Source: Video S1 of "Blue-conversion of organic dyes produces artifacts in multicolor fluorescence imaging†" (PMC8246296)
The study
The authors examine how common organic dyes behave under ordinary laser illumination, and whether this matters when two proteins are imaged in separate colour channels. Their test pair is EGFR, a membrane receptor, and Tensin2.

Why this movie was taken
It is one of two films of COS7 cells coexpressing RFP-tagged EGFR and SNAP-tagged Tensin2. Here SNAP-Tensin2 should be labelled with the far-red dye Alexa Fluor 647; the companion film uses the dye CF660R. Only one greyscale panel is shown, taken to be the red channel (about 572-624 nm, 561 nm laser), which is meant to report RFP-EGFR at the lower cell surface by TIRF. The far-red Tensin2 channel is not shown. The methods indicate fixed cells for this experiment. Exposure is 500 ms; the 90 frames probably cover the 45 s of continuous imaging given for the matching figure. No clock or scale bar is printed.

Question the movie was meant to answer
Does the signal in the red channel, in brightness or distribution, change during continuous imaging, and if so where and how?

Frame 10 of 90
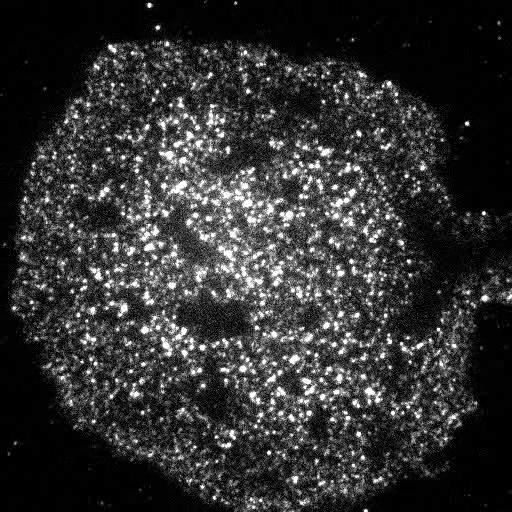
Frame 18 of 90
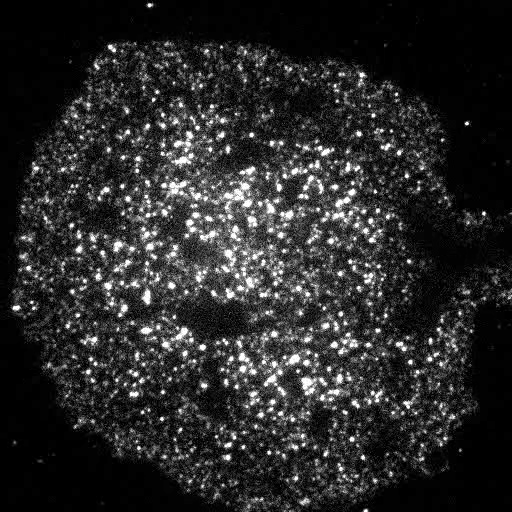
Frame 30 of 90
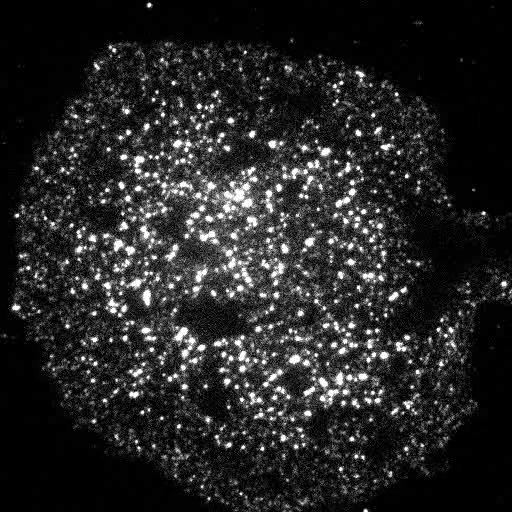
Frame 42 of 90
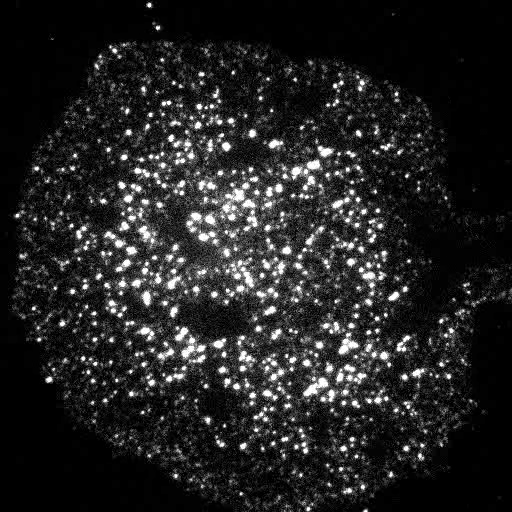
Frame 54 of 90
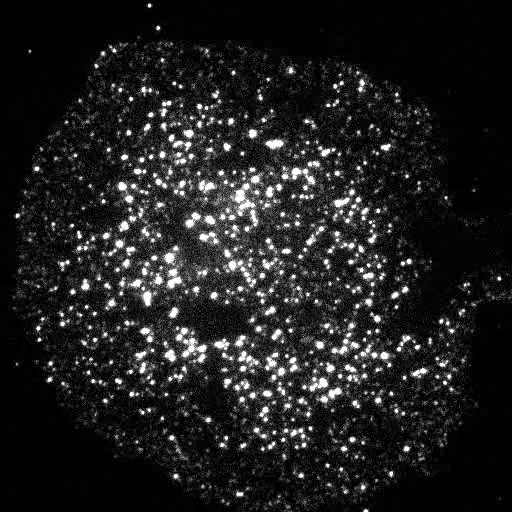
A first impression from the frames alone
Stationary puncta keep switching on at formerly dim sites while the diffuse RFP-EGFR pool bleaches. Seen: the haze falls throughout, yet new bright puncta appear without travelling and many stay lit for seconds. The late bright pattern is largely not the surviving part of the first frame. Known: bleaching alone only removes signal, and some far-red dyes can be converted to shorter-wavelength emitters by light. Inference: Alexa Fluor 647 on SNAP-Tensin2 is probably becoming visible in the channel meant for EGFR, so late frames would show false overlap between the two proteins. RFP leaving dark states remains possible, because the Tensin2 channel is not shown.

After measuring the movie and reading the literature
Far-red dye converts and fakes receptor spots
In one filmed cell, the red-labelled receptor fades while hundreds of fixed spots switch on in its channel, most likely because laser light turns the far-red dye on a second protein into a red-emitting one, as the source paper itself reports.

Three tests that would settle the cause could not be run: there is no far-red movie, no dye-only Tensin2 film and no RFP-only film. What follows rests on one cell per dye.

The film should show EGFR tagged with RFP in a fixed COS7 cell that also carries Tensin2 labelled with Alexa Fluor 647. The receptor haze bleaches: the median grey level falls from 60 to 6. Bleaching alone should also remove the spots, yet strong spots level off at about 830-860 from frame 45.

These are not merely survivors. Of 892 late spots, 59% are brighter than at the start and 45% had almost no early contrast. About half (51%) overlie an early spot, against a quarter by chance, so 'largely not the surviving part' is somewhat strong. There are 464 large step-ons against about 44 in shuffled traces, and 334 large step-offs against 52. Spots that stay lit do not travel (median 0.22 pixel over 10 frames). Of 187 large step-ons in frames 10-45, about half are dark at the end.

The companion film, RFP-EGFR with the more photostable CF660R, has no large step-ons, although simulated bright ones are recovered. It is not silent: weak step-ons exceed chance (578 against 218), mostly short-lived. RFP blinking or slight CF660R conversion may cause these. Display scales of the two films may also differ. Still, 519 peaks gain more than 30 grey levels after frames 31-40 in the first cell and 6 in the second.

The source paper reports and explains the result. It says EGFR becomes patch-like in this video because the 561 nm laser also converts Alexa Fluor 647 to a red emitter. Fig. 2a-c and S6 show this very cell, with late red signal mostly following Tensin2, though one tall red peak in S6g has only weak Tensin2. Alexa Fluor 647 without RFP gains red signal after 642 nm bleaching (Fig. 1a, S4a), at about 1% of molecules (S5), and this depends on oxygen (S7). Spots also light up on bare glass here (87 against 10), perhaps stray dye.

The observation is confirmed. The interpretation is supported, chiefly by the paper's own controls, and is its central claim. A later paper describes the same class of artefact with other dyes. What remains is a count of switching in one cell, consistent with ordinary blinking and bleaching of converted dye, which is inferred.

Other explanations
(1) RFP leaving dark states or EGFR clusters blinking: about 4% as main cause, but a likely minor contributor. For: steps both ways; the CF660R cell, which also has RFP-EGFR, shows weak step-ons above chance (578 against 218), 17% of them lasting (50 of about 295). Against: 0 of these are large, although simulated steps of 30 grey levels were 91% recovered at the low threshold and those of 120 100% at the usual one. CF660R conversion could equally cause the weak ones. Needs an RFP-only cell; not available.
(2) Movement of EGFR into Tensin2 patches: about 1%. For: pattern becomes patchy. Against: Methods say fixed cells for Fig. 2, single-site jumps, no travel.
(3) Bleaching haze, drift, focus or display scaling unmasking old spots: about 1% as main cause, though half of late spots overlie early ones. Against: grey levels rise at 59% of late spots while the cell dims; 519 peaks gain after f31-40.
(4) Red-emitting impurity or dye stuck nonspecifically: about 1% for cell-wide gains. For: 87 glass spots, 64 of them first bright after f30. These may be the same dye off target; untested.

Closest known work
PMC8246296 (source, opened): same film, same explanation, same figures. Nothing in the finding as written is new beyond it; left over are only event counts in one cell.
PMC11543600 (Nature Methods 2024, opened at keyword passages only): light-driven blue shift of far-red dyes such as ATTO 647N, Abberior STAR RED and ATTO 655 that can enter shorter-wavelength channels; differs in dyes, confocal/STED and lipid bilayers, and no Tensin2 or EGFR in the passages read.
PMC8323251 (cyanine phototruncation, cited there): could not be opened. PMC13022889: search listing only.

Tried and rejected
Drift, duplicate frames and step locking to the 12-frame cycle: not found. First step count (2725) counted neighbouring frames twice; replaced by the merged count. Time-shuffling shows about a quarter of small steps could be chance, but only a tenth of large ones. First control result ('almost no switching') was narrowed: with a threshold suited to its lower noise, weak step-ons exceed chance. Simulated steps: at the usual threshold 60-level steps were mostly missed (4% control, 20% main). A glass-spot brightness standard for matching display scales gave only 10 control spots, too few. Pixel-by-pixel comparison with the far-red image was not possible because figure files were not in the sandbox.

